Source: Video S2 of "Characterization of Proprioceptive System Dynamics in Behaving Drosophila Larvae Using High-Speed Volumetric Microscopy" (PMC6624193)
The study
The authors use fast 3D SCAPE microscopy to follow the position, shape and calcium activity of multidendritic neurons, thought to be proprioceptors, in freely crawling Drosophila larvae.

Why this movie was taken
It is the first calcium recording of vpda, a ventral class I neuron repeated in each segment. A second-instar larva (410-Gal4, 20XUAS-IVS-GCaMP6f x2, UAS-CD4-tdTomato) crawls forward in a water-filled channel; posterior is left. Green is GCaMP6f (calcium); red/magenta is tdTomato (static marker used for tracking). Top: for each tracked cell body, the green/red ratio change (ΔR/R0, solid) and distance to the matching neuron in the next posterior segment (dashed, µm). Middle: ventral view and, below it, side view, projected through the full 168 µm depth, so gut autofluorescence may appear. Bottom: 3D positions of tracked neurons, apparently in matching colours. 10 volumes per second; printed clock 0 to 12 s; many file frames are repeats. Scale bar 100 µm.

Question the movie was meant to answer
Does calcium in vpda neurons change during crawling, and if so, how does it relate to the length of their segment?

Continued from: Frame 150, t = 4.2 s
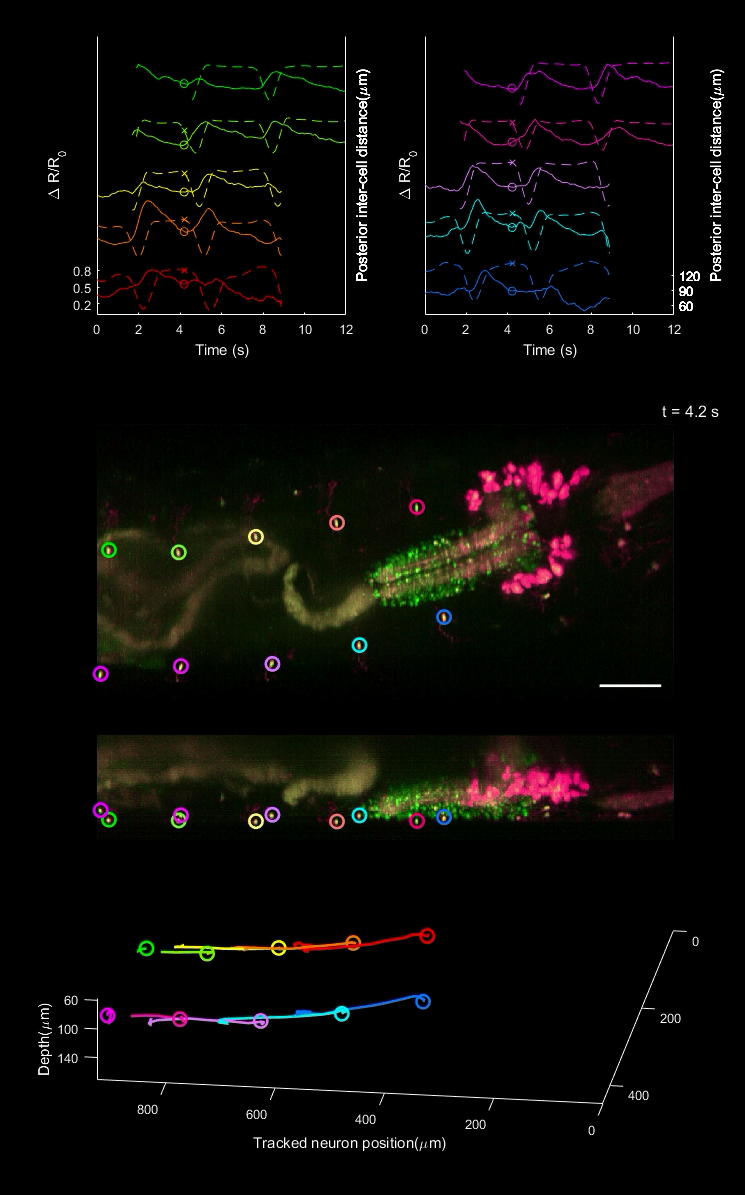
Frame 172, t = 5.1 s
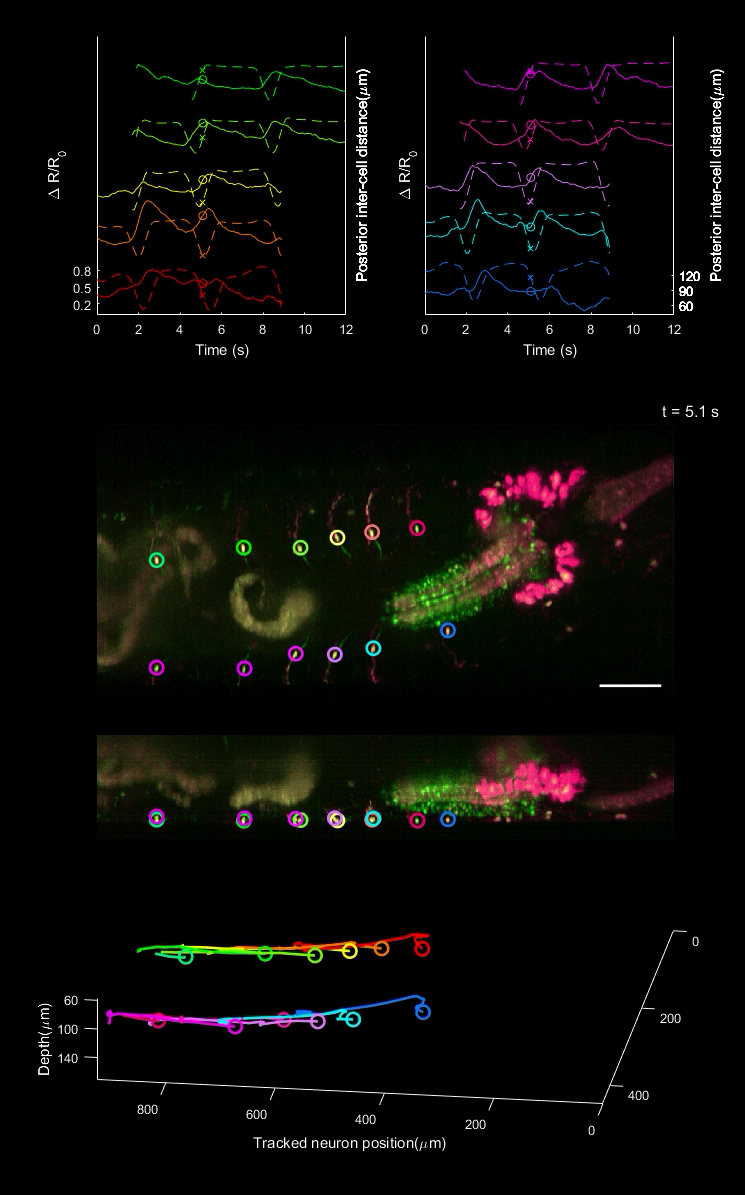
The second contraction wave runs forward through most of the tracked segments, and vpda calcium rises with it, so the response repeats. On the side that led before, spacings shorten in tail-to-head order: the fourth pair's segment from about 115 to 60–65 µm by 4.6–4.7 s, then the third and second to 50–60 µm, and the front, still shortening, to about 75. The other side lags, its front segment still near 120. The rearmost gap has already re-extended to about 140 µm.

GCaMP6f/tdTomato climbs by 0.3–0.4 in the fourth pair and about 0.2 in the third; in the fifth it gains about 0.3 on the lagging side but less than 0.1 on the other. The second neuron gains about 0.3 on the leading side, whereas its lagging partner shows only a brief bump and the front pair is flat. GCaMP6f-bright axons extend medially from the rear neurons. The leading second neuron has already risen at its shortest length, so unfolding cannot be the only trigger; folding of the dendrites probably is.

The gut advances until 4.6 s, then recoils about 140 µm, mostly in the last 0.2 s, while the cord holds nearly still, as in the first stride.

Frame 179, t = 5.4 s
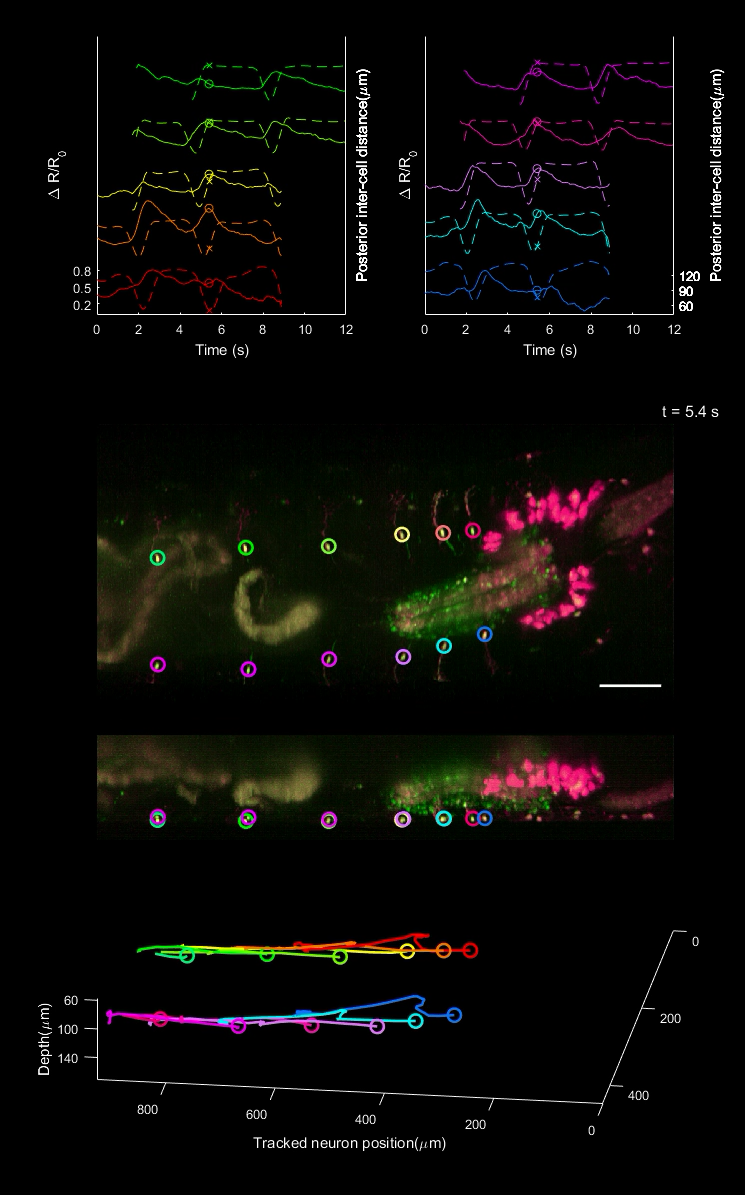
The contraction wave enters the most anterior tracked segment, while vpda calcium is highest in the segments just behind it. The lagging front segment shortens from about 120 to 65 µm and its partner from 70 to below 50 µm, nearly evening the two sides. The second pair's segment stays short at 65–70 µm, whereas the third lengthens from about 60 to 120 µm and the fourth from about 90 to 130 µm.

GCaMP6f/tdTomato rises by 0.1–0.2 in the second and third pairs, but stays flat in the front pair despite its shortening, repeating the first stride's delay. The third pair's rise during re-extension still fits slow calcium accumulation or some response to unfolding.

In short segments, vpda dendrites appear as compact bright bundles; those of the re-extended fourth pair fade. This suggests folding packs dendrites together, supporting it as the mechanical stimulus. The gut's recoil has stopped, and the cord's tail end holds still as its front swings toward the lagging side.

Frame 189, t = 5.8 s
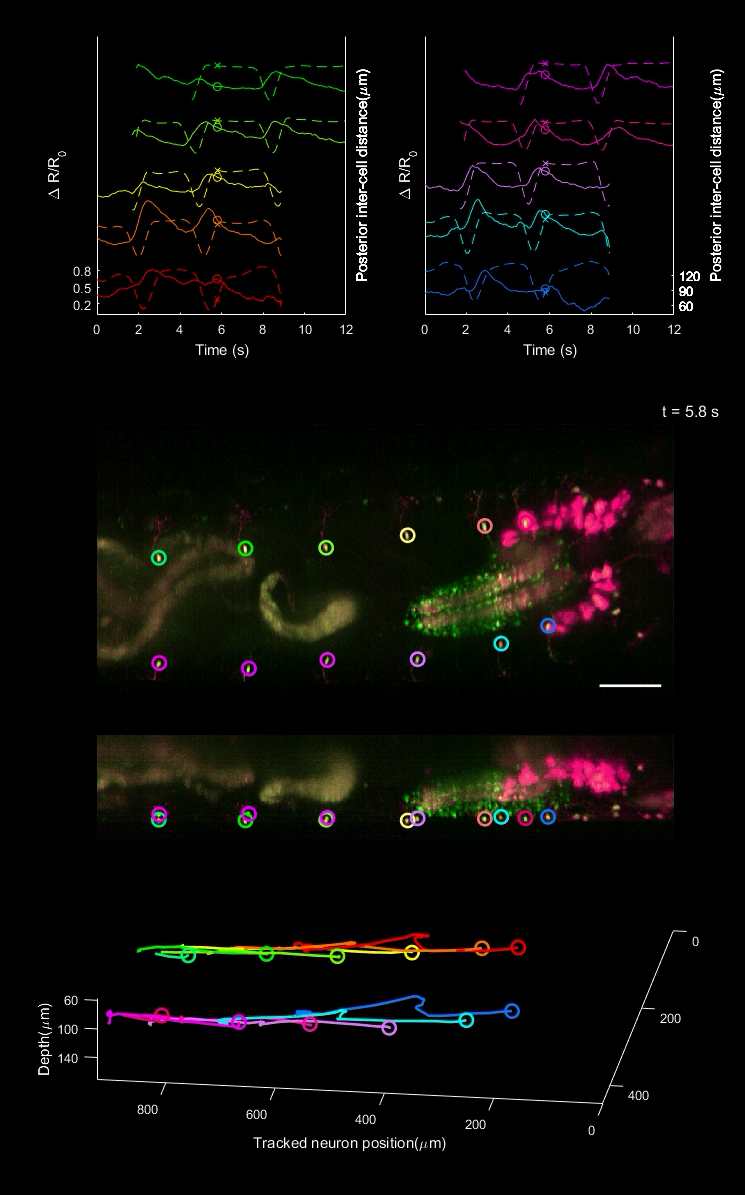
The contraction wave is leaving the tracked segments. The second pair's segments re-extend from about 65 to 125–135 µm, their somata slowing as they reach full length. The front segments are first carried headward while still short, then lengthen only in the last 0.2 s, to about 65 and 80 µm.

In the second pair, GCaMP6f/tdTomato falls by about 0.2 on the leading side during this lengthening and stays near its peak on the other. The leading neuron had therefore peaked while its segment was short, which favours folding over unfolding as the trigger. Its dendrites spread and dim again, consistent with unpacking. The more posterior pairs drift down slightly at nearly full length.

The front pair is almost flat, rising by less than 0.1 on one side. This is weaker than in the first stride, so response size varies between cycles, unless the tdTomato-rich glands now overlying these somata distort the ratio.

The gut advances 40–60 µm and the nerve cord about 25 µm, again following the re-extending body wall.

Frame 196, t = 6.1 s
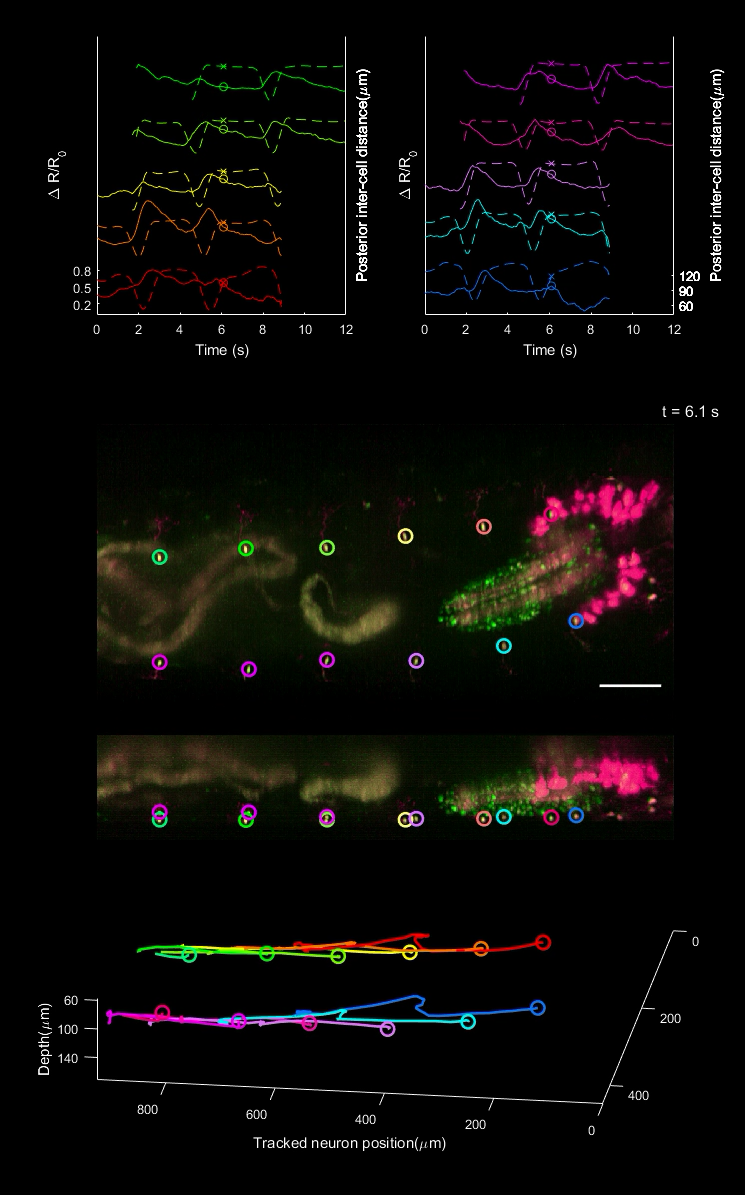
The larva is re-extending its most anterior tracked segment, ending the second wave here, while vpda neurons behind it recover. The front somata are carried about 45 µm headward, slowing as they go, and the second pair holds still; front spacings lengthen from about 65 and 80 µm to roughly 110 and 125 µm.

GCaMP6f/tdTomato stays within 0.1 of its previous level in the front pair, slightly down on one side. This large lengthening therefore evokes no clear calcium rise, further weakening unfolding as the stimulus. Folding evoked little here either, so the weak response may reflect adaptation or incomplete recovery between strides, although tdTomato-rich gland still overlies at least one of these somata. The second pair falls by 0.1–0.2 at constant full length, as expected if calcium is being cleared after folding; the rear pairs change little.

The nerve cord slides about 50 µm and the gut about 70 µm, both moving fastest as the front somata slow, again consistent with viscera catching up with the advanced body wall.

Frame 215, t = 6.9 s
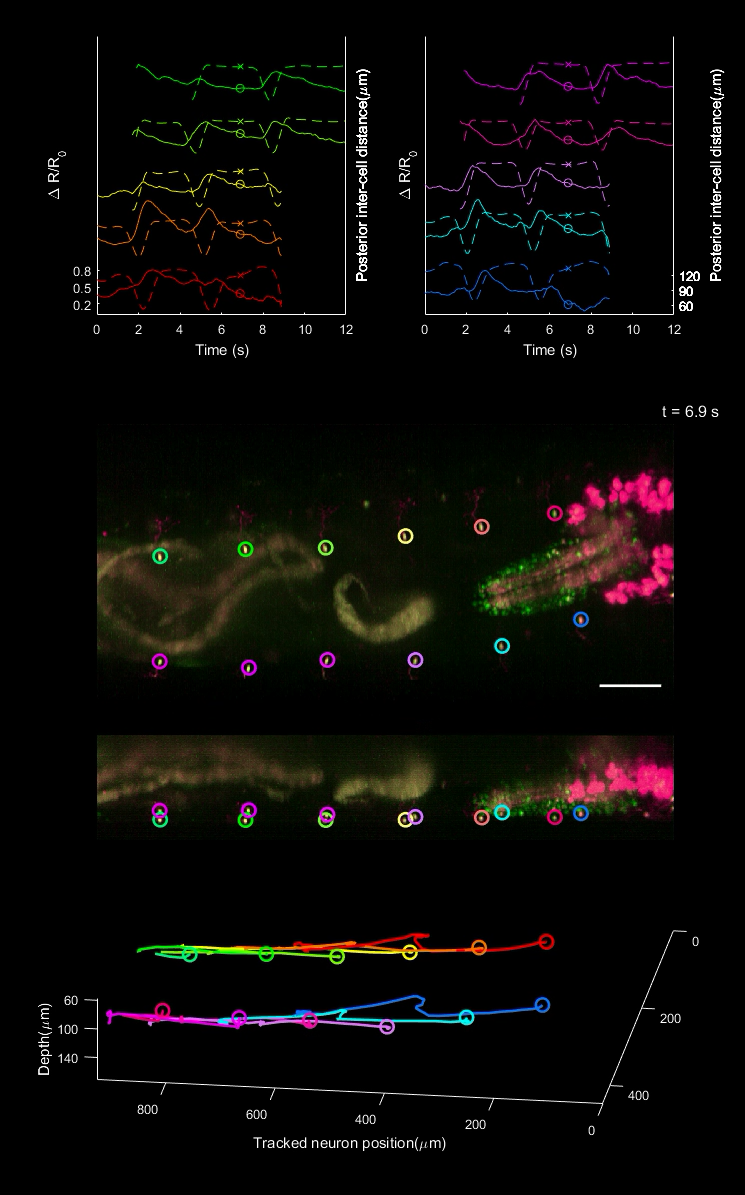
The larva pauses between contraction waves at these segments, and vpda calcium decays while segment length barely changes. The front somata creep 5–10 µm headward, taking their spacing to about 120–135 µm, and the other somata stay within a few micrometres. GCaMP6f/tdTomato still falls on both sides: by about 0.15 and 0.3 in the front pair, 0.2 in the second and 0.1–0.15 in the third, but only slightly at the rear, where most recovery had already happened. As after the first stride, extended segments do not sustain the signal. The fall probably reflects calcium clearance and slow GCaMP6f decay once folding has ended.

The larger front fall reaches that cell's lowest level so far. The tdTomato-rich gland is withdrawing from the front somata, and losing overlapping tdTomato should raise the ratio, so simple overlap does not explain the drop.

The nerve cord and gut each slide about 55 µm headward, about half of it in the first 0.2 s, then slow. This fits viscera settling after the stride; no new surge has begun.

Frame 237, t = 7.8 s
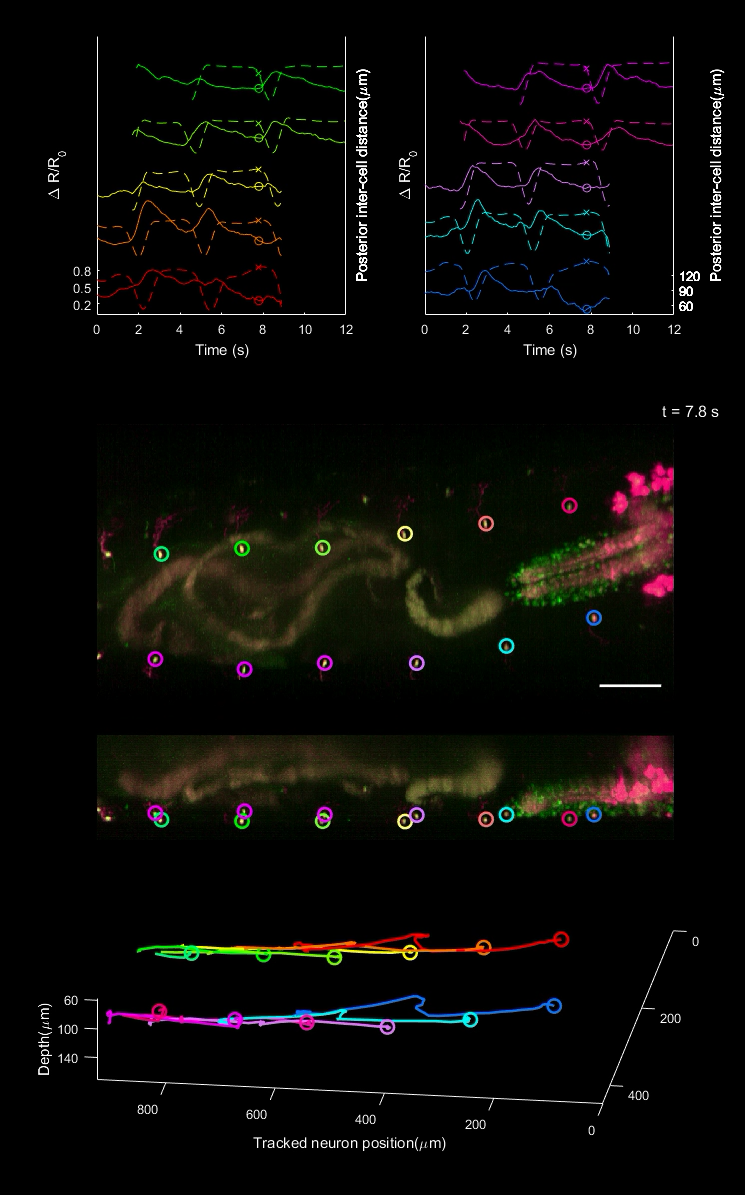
The larva starts its third stride: the viscera surge headward as a contraction wave reaches the rear of the tracked region. The gut advances about 110 µm and the nerve cord about 55 µm, fastest after 7.6 s, when cord and glands also withdraw quickly. A new pair of somata, probably the next posterior vpdas, appears only about 90 µm behind the rearmost tracked pair, so that segment is probably already shortening. The gap ahead of it has begun to narrow slightly on the side that led both earlier waves.

Calcium has not yet answered. GCaMP6f/tdTomato is flat in the fifth pair and falls by about 0.05–0.15 in the four pairs ahead of it. The front somata meanwhile creep about 20 µm headward, stretching their segments to about 135–150 µm, perhaps helped by displaced fluid and organs. Falling calcium during this extension again argues that stretch is not the stimulus, and organ movement still evokes no shared response.

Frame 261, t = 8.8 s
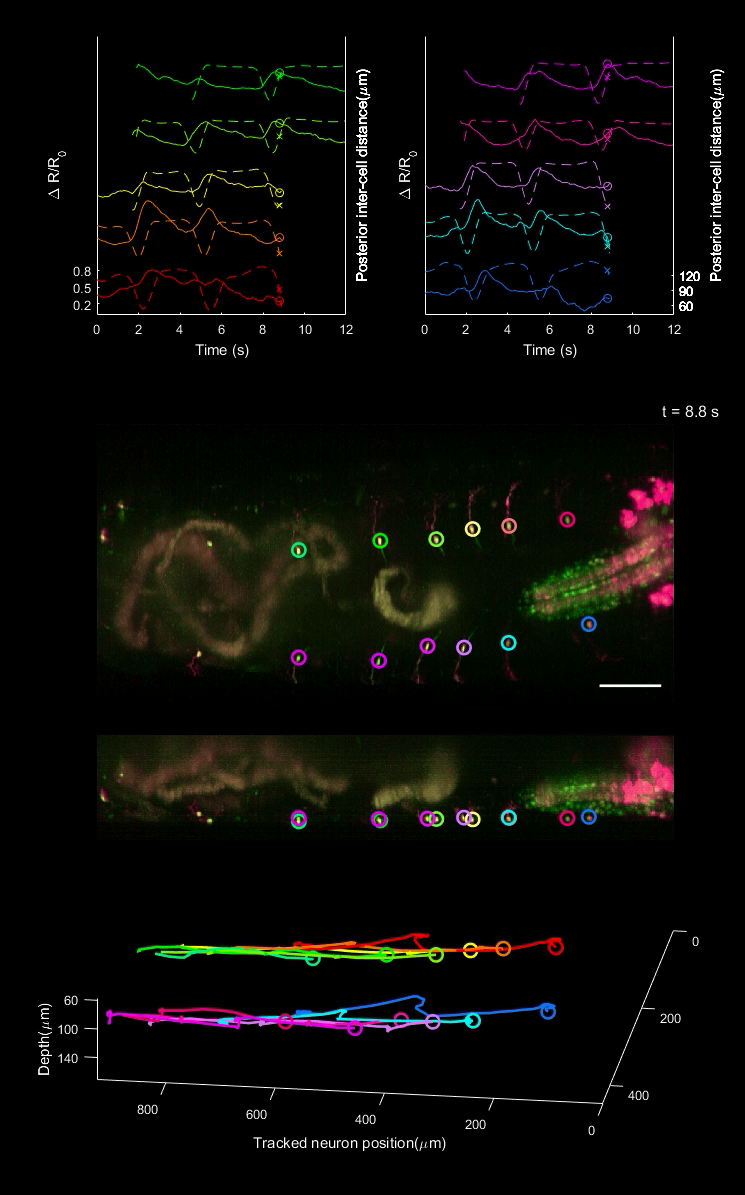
The third contraction wave sweeps forward through these segments, and vpda calcium again follows from the rear. The fifth pair's segments (counting from the head) shorten from about 130–145 to 60–70 µm, then re-extend to roughly 135; the fourth are lengthening, the third short at 60. The second has reached 60 and 75 µm, and the front has shortened clearly only on the side that led before.

GCaMP6f/tdTomato climbs about 0.25–0.4 in the fifth pair and 0.2–0.25 in the fourth, their axons bright toward the cord. The third pair is flat or slightly down and the second mixed despite shortening with compact dendrite bundles, as expected if calcium lags folding. Traces for the front three pairs end about now, so later responses would be missed.

One exception is the lagging front neuron, which rises about 0.2 before real shortening, possibly contaminated by the bright cord swinging beside it. The gut advances, then recoils, mostly in the last 0.2 s, while the cord holds, as in earlier strides.

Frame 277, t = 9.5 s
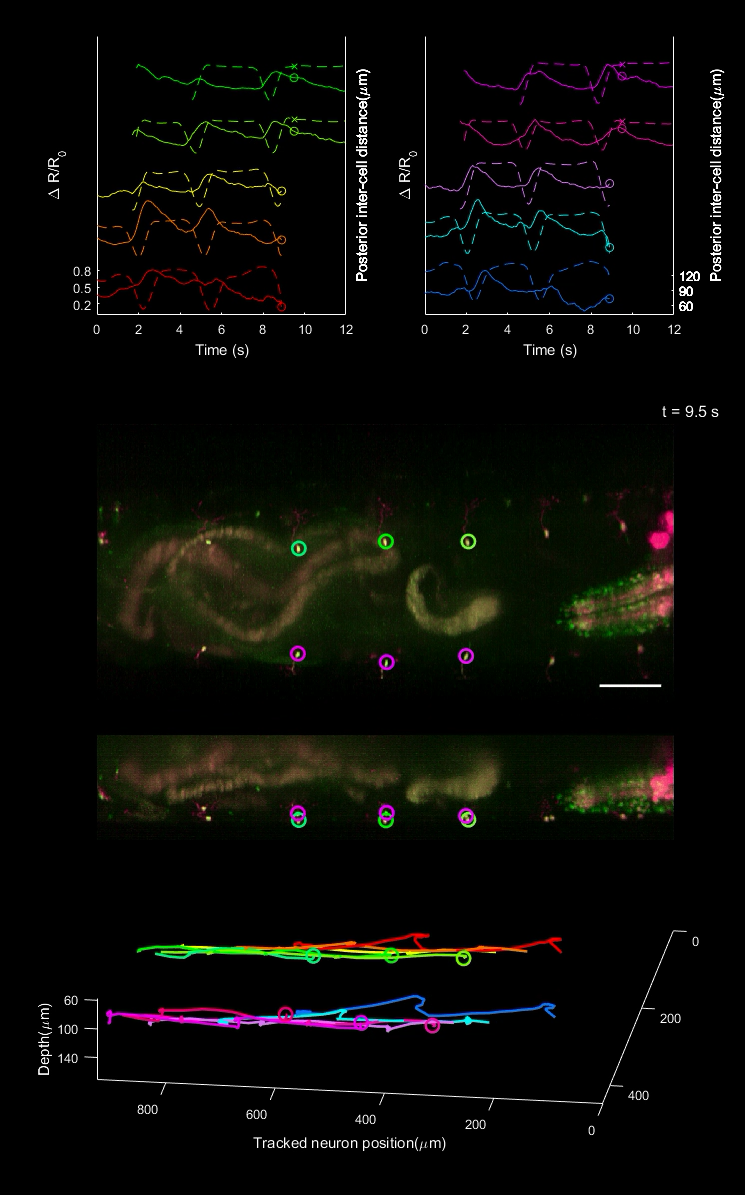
The third contraction wave leaves the rear and middle segments and moves toward the head, and most vpda neurons behind it begin to recover. The fourth pair's segments re-extend from about 80–90 to 135–140 µm, mostly within 0.2 s, and then hold; the fifth lengthen slightly, to about 140 µm. GCaMP6f/tdTomato falls by about 0.1–0.2 in the fifth pair and in the leading fourth neuron, mostly after full length is reached, so extension again does not sustain the signal. The lagging fourth neuron instead rises by about 0.1, most of it during re-extension, and levels off at full length by about 9.2–9.4 s. Slow calcium accumulation after folding could explain so late a peak, but a response to unfolding in that cell is not excluded.

Farther forward, the untracked third and second vpdas are carried headward in turn, and on the leading side their spacings return to about 120–125 µm. Their compact dendrite bundles spread and dim, supporting mechanical unpacking, but with tracking lost their calcium response cannot be measured.

The gut finishes its recoil by 8.9 s, then advances about 100 µm. The nerve cord waits until about 9.1 s before sliding some 50 µm headward and straightening, again trailing the advancing body wall.

